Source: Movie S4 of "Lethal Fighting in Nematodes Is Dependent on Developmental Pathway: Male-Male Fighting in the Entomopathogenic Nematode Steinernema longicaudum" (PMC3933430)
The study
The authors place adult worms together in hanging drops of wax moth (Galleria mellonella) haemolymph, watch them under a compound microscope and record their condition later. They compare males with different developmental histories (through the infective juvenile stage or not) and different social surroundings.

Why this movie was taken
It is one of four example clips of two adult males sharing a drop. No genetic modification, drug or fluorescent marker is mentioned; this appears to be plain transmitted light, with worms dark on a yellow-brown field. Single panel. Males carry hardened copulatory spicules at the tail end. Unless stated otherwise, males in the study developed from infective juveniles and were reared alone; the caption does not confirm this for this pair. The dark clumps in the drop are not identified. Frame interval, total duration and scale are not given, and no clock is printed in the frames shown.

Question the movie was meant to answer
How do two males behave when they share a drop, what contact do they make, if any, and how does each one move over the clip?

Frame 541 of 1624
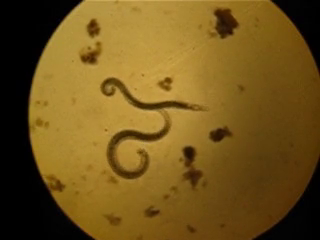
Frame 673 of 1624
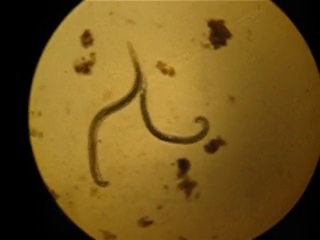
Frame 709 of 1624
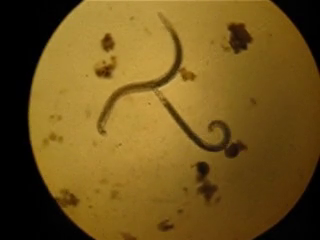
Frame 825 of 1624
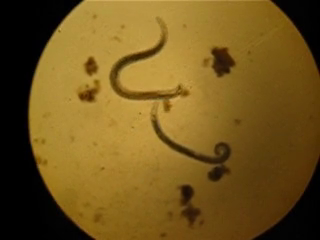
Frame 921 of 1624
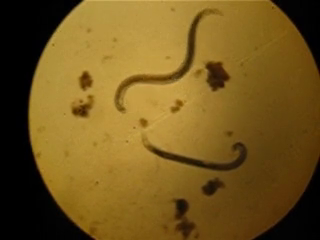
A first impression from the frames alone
The decline may run from front to tail, with the never-gripped tail moving last. Frames: the front still bends at 541-649, then is mostly straight or gently curved and nearly fixed by 741-834. The tail meanwhile keeps a tight spiral, and the last clear movement is the tail unwinding and curving again (868-907), with a small trunk bend. Knowledge: the nematode nerve ring encircles the pharyngeal region, inside or near the gripped part, while male tails have their own ganglia and copulatory muscles. Inference: damage or blockade at the front could remove descending drive while tail circuits run on for a while. A simple alternative is that the tail spiral is only a held posture and the whole worm is tiring equally.

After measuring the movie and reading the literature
Beaten worm's head moves after tail stops
In one fight, a male roundworm released from a grip near its head made a late tail movement and later one small head flick while its tail stayed still, so the proposed shutdown ending with the tail does not fit this animal.

Two tests could not be completed. The only other head-grip movie, S2, does not give a readable order, and active movement of the head could not be fully separated from drag by the fluid. What follows concerns one beaten male.

That male was gripped near the front and then freed. The first reader proposed that his body shut down from front to tail, the tail moving last. The tail movement is real: a tight spiral held from about 715 to 865 opens at 868-880 with a small trunk bend and curls again by 907-922, without the other male on it.

The front was not fixed meanwhile. Its direction changes from 57 degrees at 715 to 90 at 739 and back to 37 at 895. This is slow, includes a period of contact, and may be relaxation.

The decisive event comes later. Between 1174 and 1177 the head flicks 4.5 pixels relative to the trunk, while tail edges, field specks and nearby debris stay put. After 925, in frames where the worm's outline was not merged with anything, head steps above 4 pixels occur in 3 of 110 comparisons and tail steps above 3 pixels in 0 of 108. Only the 1174 step is clearly free of contact, so the order rests on one event. The reader had named a later front movement as what would refute the claim.

Some results went the other way. A first counter missed this flick and showed tail shifts of 2-3 pixels, one overlapping its aftermath, when the tail outline also shrank; I take these as outline noise. The other male was approaching, 34 and later 15 pixels away, so a limp head pushed by flow remains possible, at about 18%. In S2 the tail bend itself varies by about 30 degrees, which withdraws my earlier statement that it was held. Across three further movies, none shows the claimed order, but only one has the right grip and it is undecided.

The paper settles the ordinary reading. This movie's legend says the freed victim ceased activity 'apart from some weak movements of the head'. Figures 1 to 4 show wraps, deaths and paralysis, not movement along the body. Work in C. elegans shows that tails can undulate while the front is paralysed, so the reader's idea was possible in principle.

Seen: the tail unwinds late and the head flicks later. Untested: whether the flick is muscular, what was injured, and whether other victims behave alike. The nerve-based reading is not supported, and what was left moving is already in the source paper.

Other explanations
(a) Front-to-tail loss with the tail last (the claim): about 4%. For: clear tail movement at 868-907; C. elegans tails can undulate while the front is paralysed (PMC5780042). Against: 0 of 108 tail steps over 3 px after 925 versus the head step at 1174-1177; legend says the head moved last.
(b) Flick is passive drag on a limp head, and the whole worm stopped at about 922: about 18%. For: the other male swims in as the flick happens, 34 to 15 px away. Against: nearby debris and specks are still, the displacement is abrupt, and the head partly returns while the other male is nearer. It leaves the last voluntary movement at the posterior, so the claim would be less clearly refuted, but the legend still speaks against it.
(c) Roll, focus or mask error: about 3%. Against: the flick is visible by eye and as a shift of the end of the worm.
Compatible with any of these: the held spiral is sustained contraction; the paper says paralysed worms keep a kinked posture indicating contraction.

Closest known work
PMC3933430 (opened): same movie, same victim; already reports weak head movement remaining. Left as new: only the frame-level timing and the late tail unwinding at 868-907.
PMC5780042 (opened in passages): in C. elegans, paralysing the anterior 33-45% left robust posterior undulation. Same: posterior movement with a disabled front is possible in a nematode. Differs: light-induced paralysis, rhythmic undulation, other species; here the tail made one slow change and then stopped before the head.
PMC6736843 (opening seen in search only): posture held by muscle tone while locomotion stops; a lead, not a test.

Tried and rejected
Full curvature kymograph from 490: not made. The automatic skeleton gave no output, and the worms overlap at 490-715, which was judged by eye. Replaced by trunk-fixed registration, end tracking, segment directions and step counts. Positive control: the trunk-fixed measure sees the visible tail re-curl at 901-910. First step counter rejected: its head filter removed the visible 1174 flick, and several of its head events are contact or lost pale tip. S2 late traces rejected as unreliable; earlier S2 claim withdrawn. Searches for closer Steinernema fighting work found only the source.

